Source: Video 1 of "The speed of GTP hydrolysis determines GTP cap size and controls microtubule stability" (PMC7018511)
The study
The authors make recombinant human α/β-tubulin (TUBA1B/TUBB3, expressed in insect cells), wildtype or mutated at the catalytic glutamate 254 of α-tubulin, and use microscopy of purified proteins to study GTP hydrolysis, microtubule behaviour and binding of the end-binding protein EB3.

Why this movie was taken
It is the basic description of the wildtype protein. There are no cells. Non-fluorescent, GMPCPP-stabilised, biotinylated microtubule seeds are fixed to a passivated glass surface, and 12 µM unlabelled wildtype human tubulin with GTP is added at 30°C. No EB3 is shown. Imaging is label-free interferometric scattering (iSCAT) microscopy, background-corrected and filtered; microtubules appear as bright lines on a dark, grainy background, and no colour separates seed from newly added polymer. Single panel. The printed clock (min:sec) runs from 01:00 to 08:54, about 5 s per frame judging from the clock and frame count. Scale bar 5 µm.

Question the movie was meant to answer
How do microtubules made from this purified wildtype human tubulin behave over time, in particular at their ends?

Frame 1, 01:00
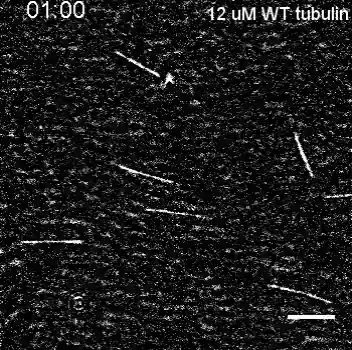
The system is a minimal microtubule assay: purified human α/β-tubulin, GTP and stabilised templates, with no motors, EB3 or other regulators. GTP-tubulin dimers add to the ends of seeds, sparing them the slow step of nucleation. From other work, once a dimer is buried in the lattice, α-tubulin's glutamate 254 helps hydrolyse the GTP on the β-subunit below it, leaving a strained GDP lattice held together by a GTP-rich cap at the end. Losing that cap should trigger catastrophe, and regaining it rescue; the plus end usually grows faster than the minus end. The seeds contain GMPCPP, which hydrolyses very slowly, so they should survive when the new polymer depolymerises. The experiment asks whether this recombinant wildtype tubulin shows such dynamics, the reference for hydrolysis mutants.

At 01:00, seven separate microtubules lie on the glass, one running out of the field; the six complete ones measure roughly 5–7 µm. They scatter light along their whole length, so seed and any new extension look alike. Tubulin has already had time to add, and some of this length is probably fresh polymer, but one frame cannot show which ends are growing, or which are plus ends. Free dimers are too small to resolve here.

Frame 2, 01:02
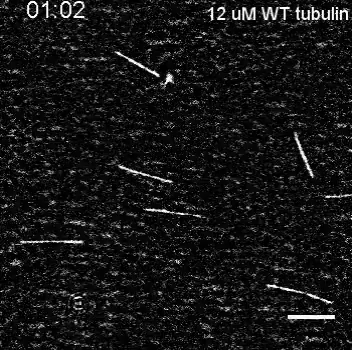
No microtubule gains or loses a resolvable length in these two seconds; all seven remain in place, as expected for seeds held to the glass. A few ends, such as those of the lower-left and lower-right microtubules, seem to reach slightly farther out, but by only a few tenths of a micrometre at most, within the flicker of their faint tips, so I would not call it growth.

The lack of change is still informative. In similar assays, ends grow at around a micrometre per minute, adding only tens of nanometres in two seconds, so slow elongation could be under way unseen. GDP lattice that has lost its cap typically shortens at ten or more micrometres per minute, and would probably have retreated visibly. None does, so the ends are probably either still GTP-capped or already back at stable GMPCPP seed. This pair of frames cannot separate those states.

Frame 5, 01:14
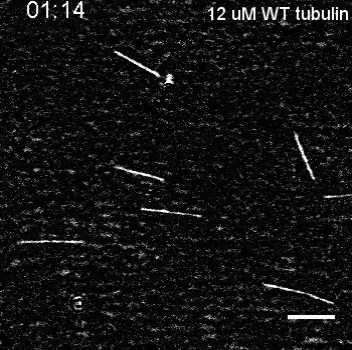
One microtubule end has undergone catastrophe. In the upper of the two neighbouring microtubules near the centre, the right-hand end still holds its length at 01:04, but by 01:08 it has lost about 0.9 µm, and it is no shorter at 01:14. That is at least 13 µm/min, a speed typical of uncapped GDP lattice, so this end has probably lost its GTP cap. The lost stretch was therefore probably fresh polymer rather than seed. Shortening stopped within seconds, probably at the GMPCPP seed, although a rescue is possible because seed and extension look alike.

Meanwhile, the opposite end of this microtubule and several others, such as the left-hand ends of its neighbour and of the lower-right microtubule, creep outward by roughly 0.3–0.4 µm. The drift is steady across successive times, so slow GTP-tubulin addition, around 1–2 µm/min, now seems likely. Growing and shrinking ends coexist in one tubulin pool, so each end switches on its own.

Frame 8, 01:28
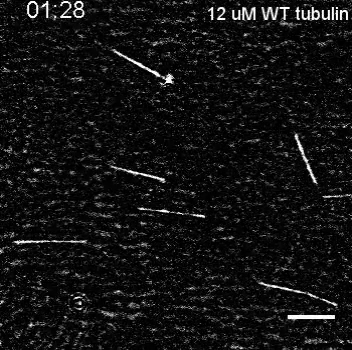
Most ends are now elongating, and none undergoes catastrophe: GTP-tubulin is probably arriving fast enough to keep each cap ahead of hydrolysis. The lower-right microtubule gains about 0.4 µm at each end in 14 seconds, and the lower-left one about 0.4 µm at its left end but only 0.1–0.2 µm at its right. The faster ends therefore add roughly 1.5–2 µm/min, or some 40–55 dimers per second for a typical 13-protofilament lattice, and this makes the growth suspected earlier convincing.

Because several microtubules extend at both ends, plus and minus ends are probably both assembling, but rate differences this small do not identify polarity. The steep microtubule on the right adds about 0.5 µm at its lower end while its upper end stays still. The topmost microtubule's right end closes the short gap to the particle in its path, which now hides its tip.

The end that collapsed earlier, on the upper central microtubule, gains at most 0.2 µm, although its opposite end gains about 0.4 µm. Its shrinkage has clearly stopped; it probably rests at its GMPCPP seed, and any regrowth is slow.

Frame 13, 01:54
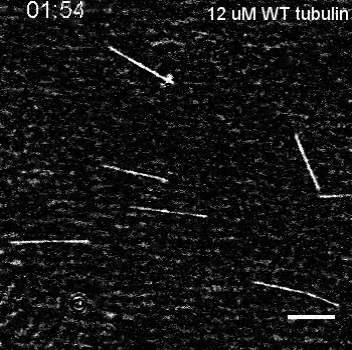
Growth dominates, and it is now clearly unequal at the two ends. In the central pair, each microtubule extends its left end by about 0.9 µm in 26 seconds (roughly 2 µm/min), while the right ends gain only about 0.2–0.3 µm. The steep microtubule adds a similar 0.9 µm at its lower end and nothing resolvable at its upper end. The faster ends are therefore probably plus ends, where the exposed β-tubulin accepts dimers more readily, although a slow or paused plus end could mislead us, and nothing here marks polarity directly.

Rates also vary over time: the lower-left microtubule gains about 0.4 µm at its left end, mostly early, then slows, so its growth is not uniform.

The end that collapsed before 01:14 creeps outward by about 0.2 µm. Together with the previous interval that is some 0.4 µm in 40 seconds, or 0.6 µm/min, so it is probably regrowing slowly and began with little delay. The topmost microtubule's right tip just emerges beyond the particle, which therefore did not stop its assembly. No end shortens quickly, so the growing ends have probably kept their GTP caps.

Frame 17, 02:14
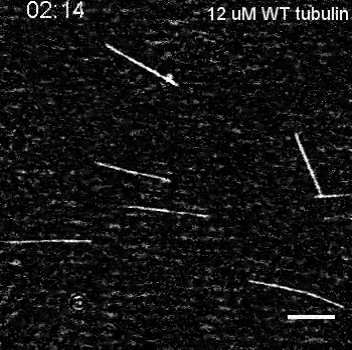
The microtubules keep elongating without a catastrophe, so over these 20 seconds GTP-tubulin addition probably keeps ahead of cap loss at every growing end. The upper central microtubule adds about 0.9 µm at its left end, above 2 µm/min. Its right end, the one that collapsed earlier, gains another 0.3 µm, which makes the suspected regrowth more convincing: after depolymerisation an end can probably start again from its seed.

The lower-left microtubule's left end gains about 0.4–0.5 µm and reaches the edge of the field, where it can no longer be followed. The lower central one's left end adds some 0.5–0.8 µm, but its tip is faint, so this is no evidence of slowing. The lower-right microtubule gains a similar 0.4–0.5 µm at both ends, a reminder that rate over one interval is a weak guide to polarity. The topmost one's right end, now clear of the particle, adds about 0.5 µm.

The steep microtubule's lower end grows about 0.5 µm and meets its horizontal neighbour, whose free end has also extended past the meeting point. Neither visibly bends or shortens, but this view cannot show whether they touch or overlap at different heights.

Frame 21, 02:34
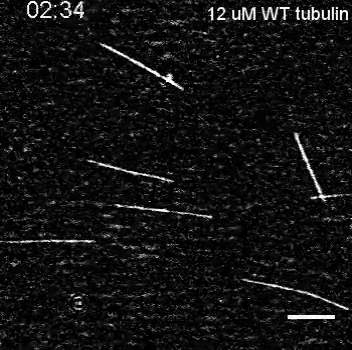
Net assembly continues and no end undergoes catastrophe, so the growing ends have probably kept their GTP caps for another 20 seconds. The left ends of the central pair still lead, each adding about 1 µm, against 0.3–0.4 µm at their right ends. This repeated asymmetry strengthens the guess that the left ends are plus ends.

The previously collapsed end keeps regrowing slowly, supporting renewed assembly there. The lower-left microtubule's right end adds about 0.4 µm. The topmost one extends at both ends by about 0.5–0.7 µm, and the lower-right one by about 0.7 µm at its left end, while its right end nears the field edge.

The steep microtubule's lower end crosses its horizontal neighbour: a faint tip appears beyond it at 02:28 and is clear at 02:34. The tip is about where its earlier pace of some 2 µm/min would have carried it, so the crossing did not measurably delay GTP-tubulin addition. The new tip points slightly off the old line, probably because a short free end can flex. The two may pass at slightly different heights. The steep one's upper end still shows no resolvable growth.

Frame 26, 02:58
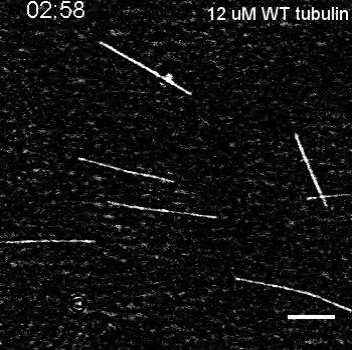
The crossing microtubule resolves the encounter on the right. The steep one's lower end adds about 0.5 µm and now extends clearly past its horizontal neighbour, which itself lengthens by about 0.4 µm. The new free tip wavers slightly, but neither microtubule collapses, so the contact, if there was any, did not stop GTP-tubulin addition.

Elsewhere assembly still outpaces cap loss, with no catastrophe in 24 seconds. The left ends of the central pair each gain about 1 µm (roughly 2.5 µm/min), and the lower-right microtubule's left end about 0.7 µm. The topmost microtubule's right end advances steadily by about 1 µm, now as fast as the leading ends.

The end that collapsed earlier gains no more than about 0.1 µm, so its regrowth has slowed or paused, or its tip is too dim to follow; it has not shrunk. The right end of the lower-left microtubule, which had been growing at about 1 µm/min, stops advancing after about 02:38. Here slow addition may be letting hydrolysis catch up with the cap. The steep one's upper end also holds still. The lower-left microtubule's left tip lies at the field edge and cannot be judged.

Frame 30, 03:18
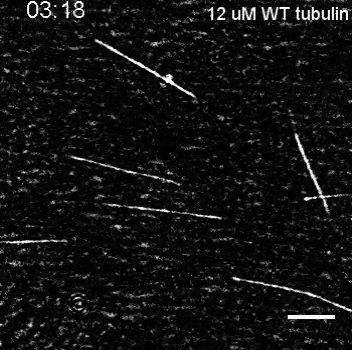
The right end of the lower-left microtubule undergoes catastrophe. It had held still up to 02:58; by 03:04 it has lost about 3 µm, and it then stops. That is at least 30 µm/min, or over 800 dimers per second for a 13-protofilament lattice, more than ten times faster than growth. GDP lattice under strain probably came apart once the end lost its GTP cap, and the preceding pause of about 20 seconds would fit a cap thinning as hydrolysis caught up with slow addition. The remnant shortens no further, probably because its GMPCPP seed resists disassembly. By 03:18 its end has crept out again by about 0.2 µm, near the limit of detection, so regrowth may already have begun.

Elsewhere GTP-tubulin keeps adding. The upper central microtubule's left end gains about 0.7 µm, the steep one's lower end 0.7 µm, and both ends of the topmost about 0.5 µm. Catastrophe is thus a local event at one end, not a shortage of tubulin. The upper central microtubule's previously collapsed end appears about 0.7 µm farther out between 03:08 and 03:18. That is faster than it has grown before, so it probably kept growing unseen with a dim tip.

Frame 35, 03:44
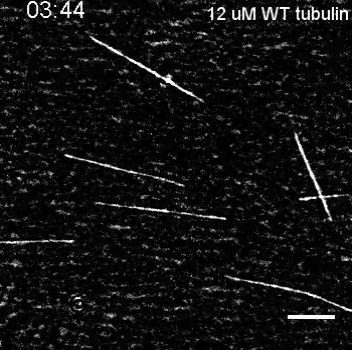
The lower-left microtubule is rebuilding the end that had just collapsed. Its right end extends steadily by about 0.7 µm, or 1.6 µm/min. GTP-tubulin has probably formed a new cap there within tens of seconds of catastrophe. Regrowth followed the collapse with hardly any resolvable lag, so it may have restarted from the GMPCPP seed or been rescued on remaining GDP lattice. This rate is similar to growing ends elsewhere, so my earlier guess that this end is a slow minus end now looks weak; its stillness before collapse was more likely a temporary pause.

No other end shortens. The central pair's left ends add about 0.7–0.8 µm and their right ends about 0.4 µm, so the previously collapsed upper right end is indeed growing again. The topmost microtubule's right end gains about 0.9 µm. The steep one's lower end adds a similar 0.8–1.0 µm beyond the crossing, while its upper end stays still, perhaps a very slow minus end.

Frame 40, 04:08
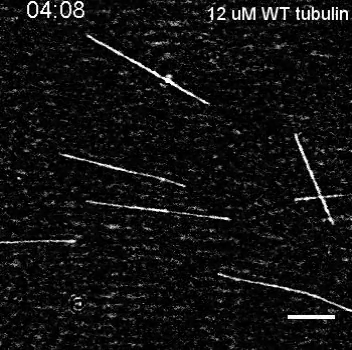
GTP-tubulin addition still outpaces cap loss at all the growing ends in view: no end undergoes catastrophe in these 24 seconds, but growth rates spread widely within the same tubulin pool. The lower central microtubule's left end gains about 1 µm (2.5 µm/min) and the lower-right one's left end about 0.8 µm, while the upper central one's left end adds only about 0.5 µm, slower than before. Its right end, the first to collapse, has nearly paused, at 0.1–0.2 µm.

The lower-left microtubule keeps its rebuilt right end but slows to about 0.3 µm, or 0.7 µm/min, half its earlier regrowth rate. That reopens the possibility that it is a minus end, which I discounted too readily from one interval. Slower addition probably leaves a thinner cap, yet the end survives so far.

The steep microtubule's lower end gains about 0.4 µm, while its upper end remains still. The lower-right microtubule's other end already lies beyond the field edge, so its growth cannot be followed.

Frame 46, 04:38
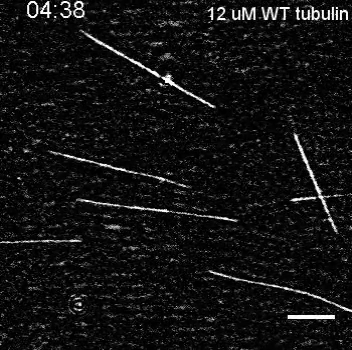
GTP-tubulin addition keeps ahead of cap loss: no end undergoes catastrophe in these 30 seconds, and two ends that had slowed speed up again. The upper central microtubule's left end adds about 1.1 µm (2.2 µm/min, against some 1.3–1.5 before). The rebuilt right end of the lower-left one gains about 0.5 µm, roughly 1.1 µm/min, and has now replaced about half of the 3 µm it lost. Slowing therefore need not lead to collapse; probably the cap either stayed thick enough or was replenished before hydrolysis exposed GDP lattice.

The left ends of the lower central and lower-right microtubules and the steep one's lower end each add about 1 µm. The first end to collapse, on the upper central microtubule, resumes with perhaps 0.4 µm, though its tip is faint.

The steep microtubule's upper end has neither grown nor shortened visibly since at least 01:14. Such long stability fits a bare GMPCPP seed end, probably a minus end, better than a paused GDP extension, but a blocked end is possible.

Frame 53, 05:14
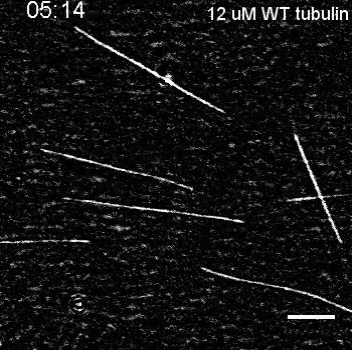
Catastrophe remains rare: GTP-tubulin addition keeps every growing end in view extending for another 36 seconds, so their caps have probably held. With about ten ends followed for just over four minutes, two collapses amount to very roughly one per 20 minutes of growth per end, a rough estimate from so few events.

The lower central microtubule's left end adds about 1.5 µm (2.4 µm/min), twice the gain of its right end. Its tip seems nearly still until 04:48 and then appears farther out, but a faint tip leaving the focal plane could exaggerate this pause. The topmost one's right end again leads, with about 1.2 µm against 0.7 µm, consistent with a plus end.

The lower-left microtubule's rebuilt end gains about 0.8 µm, recovering some three-quarters of its loss. The upper central one's once-collapsed end also advances about 0.4 µm. A past collapse therefore does not prevent sustained regrowth. The steep one's upper end still neither grows nor shrinks resolvably.

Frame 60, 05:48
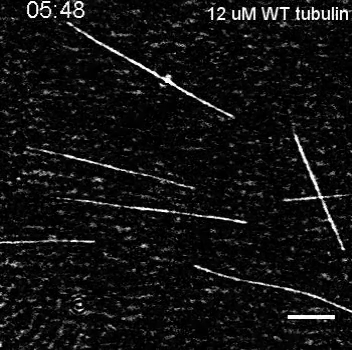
GTP-tubulin addition outpaces cap loss at all the growing ends, with no catastrophe for another 34 seconds. The lower central microtubule's left end adds about 0.6 µm by 05:34, then gains nothing resolvable, but its tip is faint and may extend unseen, so this pause is doubtful. The lower-left one's rebuilt right end keeps growing, at about 0.6–0.7 µm in the interval (1.2 µm/min), and has now replaced nearly all of the roughly 3 µm it lost.

The upper central microtubule's left end ends up about 1.5 µm farther out (2.6 µm/min), but most of this appears only at 05:44–05:48. That is too abrupt for ordinary polymerisation, so steady growth probably continued unseen while the free tip fluctuated out of focus.

The topmost microtubule gains about 1 µm at each end, so its right end no longer leads, which weakens that hint of polarity. The steep one's lower end adds 0.9 µm. The bright part of its upper end stays put, but a faint thread now continues roughly 0.5–1 µm beyond it. That end may therefore be assembling at last, with the new polymer thin or raised off the glass.

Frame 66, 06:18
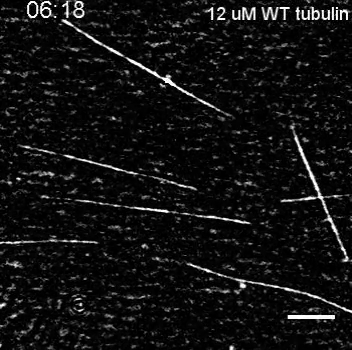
GTP-tubulin addition lengthens most ends in view over these 30 seconds, so most caps have probably held. The left ends of the upper central and lower-right microtubules each gain about 0.9 µm, and the steep one's lower end about 1.1 µm (2.2 µm/min), reaching a small particle that lay ahead of it. Whether that particle obstructs growth cannot be told yet.

The lower central microtubule's left end, which seemed stalled at 05:48, now appears about 1.6 µm farther out. Over both intervals together it averaged some 2 µm/min, its usual pace, so the stall was probably a dim tip rather than a pause. The lower-left one's rebuilt end adds about 0.3 µm, completing recovery of its lost length.

The topmost microtubule's right end stops advancing at about 05:54 and holds still until 06:14. At 06:18 its outer 2–2.5 µm shines at well under half its former strength, probably because it is already breaking down while the image is taken: a catastrophe after some 20 seconds without net growth. Its left end still gains about 0.6 µm. The steep one's upper end now shows about 0.8 µm of bright new length, so the faint thread seen there was probably real assembly.

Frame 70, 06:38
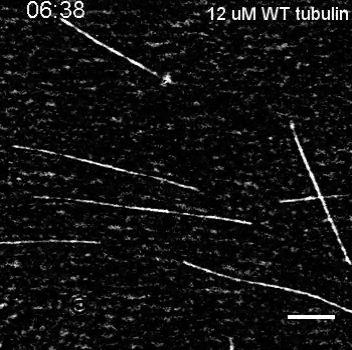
The topmost microtubule's right end is in full catastrophe, the third seen here, so the dimming of its outer part at 06:18 was the onset. It loses about 10 µm in 20 seconds: roughly 4 µm by 06:24, then continuous retreat, at some 20–30 µm/min overall. Recombinant human α1A/βIII microtubules shorten at a similar 30 µm/min from their plus ends (PMC4933209). Once the GTP cap is lost, each layer of GDP lattice that peels away exposes another that is just as unstable, so depolymerisation probably sustains itself. This end had grown for about five minutes but had stalled for some 20 seconds before it collapsed, like the lower-left end earlier; a long extension gave no protection once growth stopped. The particle along its path stays behind as the end passes, so it is probably stuck to the glass. Whether the end has reached its GMPCPP seed is not yet clear.

Elsewhere GTP-tubulin keeps adding: the central pair's left ends gain about 0.6–0.8 µm and the lower-right microtubule's left end about 0.4 µm. The steep one's upper end adds another 0.3 µm, and its lower end emerges beyond the particle by 06:34, which therefore did not block it for long.

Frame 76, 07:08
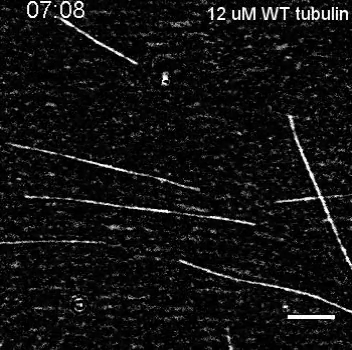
The topmost microtubule's right end finishes depolymerising and stops abruptly. It loses another 2 µm or less by 06:44–06:48, then holds its position for about 20 seconds. Having shed about 12 µm in all, it lies some 3 µm behind its position at 01:00 and has probably reached its GMPCPP seed, where slow hydrolysis keeps the lattice stable; a rescue with prompt regrowth would have shown, but a rescue followed by a pause is not excluded. The absence of resolvable regrowth suggests a lag before a new GTP-tubulin extension is established.

The steep microtubule's upper end extends by about 0.9 µm over these 30 seconds, in uneven steps. After minutes of stillness this end is clearly assembling, so my reading of it as a bare or blocked seed end no longer holds; it was at most blocked for a time.

Elsewhere assembly continues without a new catastrophe. The central pair's left ends add about 0.7–1 µm, and the lower-left microtubule's rebuilt end about 0.5 µm, so the collapse remained local.

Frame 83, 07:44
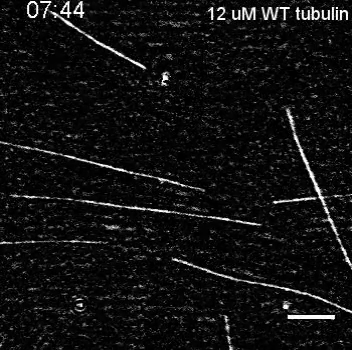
The topmost microtubule is rebuilding the end that had just collapsed. After roughly 20–25 seconds without resolvable growth, its right end advances in small, steady steps and gains about 1.1 µm by 07:44, or 1.8 µm/min. GTP-tubulin has probably re-formed a cap on the GMPCPP seed, so all three collapsed ends have now regrown, the core cycle of dynamic instability. A rescue after a pause on GDP lattice remains possible.

The steep microtubule's upper end adds about 0.7 µm gradually, which confirms real, slow assembly there, at about 1.2 µm/min.

No end undergoes catastrophe. The lower central microtubule gains about 1.5 µm at its left end and 0.7 µm at its right, keeping its asymmetry. Another microtubule extends into view from below by about 1.3 µm, a similar fast rate. The lower-left one's rebuilt end creeps forward by about 0.2–0.3 µm, slower than before, and its tip is faint.

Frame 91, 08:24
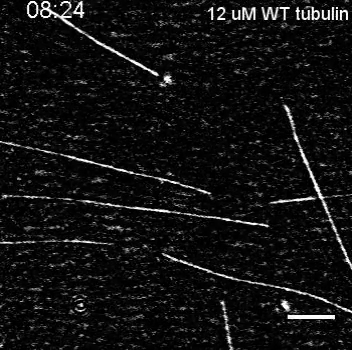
The topmost microtubule is now well into regrowth. The end that collapsed adds about 1.5 µm in 40 seconds, a steady advance of roughly 2.3 µm/min, and has replaced about 2.6 of the 12 µm or so it lost. That matches fast ends elsewhere, so GTP-tubulin has probably restored a normal growing cap, and the earlier lag belonged to restarting rather than to a damaged template. The tip now nears the stuck particle, which its predecessor passed, but this encounter is not yet resolved.

No end undergoes catastrophe. The microtubule entering from below extends about 1.6 µm and the lower-right one's left end about 1.2 µm, while the steep one's upper end adds 0.4–0.5 µm, further support for slow assembly there. The lower central microtubule adds about 0.9 µm at its right end; its left end reaches the edge of the field, so the two ends can no longer be compared. The lower-left one's rebuilt end gains about 0.5 µm, roughly 0.7 µm/min. Its faint tip keeps moving slowly outward, so slow GTP-tubulin addition is enough to keep this end from collapsing.

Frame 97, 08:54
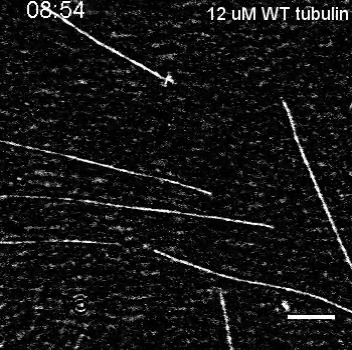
The horizontal microtubule on the right, crossed by the steep one, loses its free end, probably in a fourth catastrophe. It is intact until 08:34. At 08:38 the part left of the crossing has dropped to roughly half its signal while the part beyond it is unchanged, and by 08:44 only a short stub at the field edge remains, which persists to 08:54. At least 7 µm has gone in ten seconds or less, over 40 µm/min. Loss that starts from the free end and leaves a stable stub fits GDP lattice shedding back toward a GMPCPP seed. The speed is high, though, so detachment of the free part from the glass is not excluded. The steep microtubule stays in place, so any link between them was weak.

Elsewhere GTP-tubulin keeps adding. The microtubule entering from below gains about 1.1 µm and the lower-right one's left end about 1 µm. The lower-left one's rebuilt end adds roughly 0.7 µm, faster than before. The topmost one's regrowing end reaches the stuck particle, but whether it passes is unclear.

Wildtype tubulin has thus shown dynamic instability without regulators: slow growth, abrupt rapid collapse and regrowth at individual ends.

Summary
Purified tubulin alone drives this system. GTP-tubulin adds to ends templated by GMPCPP seeds. From other work, hydrolysis then leaves strained GDP lattice behind a protective GTP cap. From 01:14 most ends elongated, the fast ones averaging about 1.6–2.2 µm/min and the slow ones nearer 0.7–1.2 µm/min, probably plus and minus ends. Three ends clearly underwent catastrophe: the upper central microtubule's right end (about 01:08, 0.9 µm lost), the lower-left one's right end (02:58–03:04, 3 µm) and the topmost one's right end (about 06:18–06:46, 12 µm). A fourth is probable: the horizontal microtubule's left end lost at least 7 µm between 08:34 and 08:44, leaving a stub. The topmost end shortened at about 25 µm/min and the lower-left one at 30 or more; the three clear collapses stopped abruptly, probably at seeds, and regrew. The lower-left and topmost ends retreated past their 01:00 positions, so part of that starting length was already dynamic polymer. Neighbouring ends kept growing, so the switches were local. Two microtubules crossed by 02:34 without measurable delay or collapse.

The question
Wildtype microtubules show dynamic instability at their ends: slow, fluctuating growth, rare catastrophe, rapid shortening and regrowth. Growth shows best in the central pair between 01:00 and 06:18; the topmost microtubule gives the clearest full cycle, growing until about 05:54, stalling until 06:14, shortening until about 06:46, then stationary until about 07:08 and regrowing through 08:54. The movie answers the descriptive question clearly. It answers only partly where numbers matter: three or four catastrophes cannot give a reliable frequency, tips crossing dim stretches blur short-interval rates, and polarity is inferred. Rescue on GDP lattice cannot be distinguished from regrowth at seeds. The GTP cap and hydrolysis are not visible; their role needs comparison with the mutants.

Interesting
1. The steep microtubule's upper end stayed still for over four minutes, showed a faint thread from about 05:20, then grew visibly at about 1.2 µm/min from 06:18. A damaged or blocked seed end may have become competent. The late growth is fairly certain, the cause is not. In another recombinant human tubulin, fewer than 7% of microtubules showed any minus-end dynamics (PMC4933209). Labelled seeds, polarity marking with kinesin and start-time measurements at several tubulin concentrations would test this.

2. The lower-left and topmost ends each stopped advancing for about 20 seconds before they collapsed. Hydrolysis may have caught up with the cap once addition stalled; in dilution experiments, faster-growing ends survive longer before shrinking (PMC4829414). I am moderately sure of the stalls, less of the cause, because two cases are few. Many catastrophes tracked at higher frame rate, with EB3 as a cap reporter in a separate experiment, would test it.

3. Three of the four collapsing ends, counting the probable one, were slow growers, and the lower-left and horizontal ones seem to have shortened faster than the fast-growing topmost end. If these are minus ends, their lattice may come apart more quickly. I am unsure, since each lost its length within one or two frames and the horizontal one may have detached. Polarity-marked seeds filmed at many frames per second could decide.

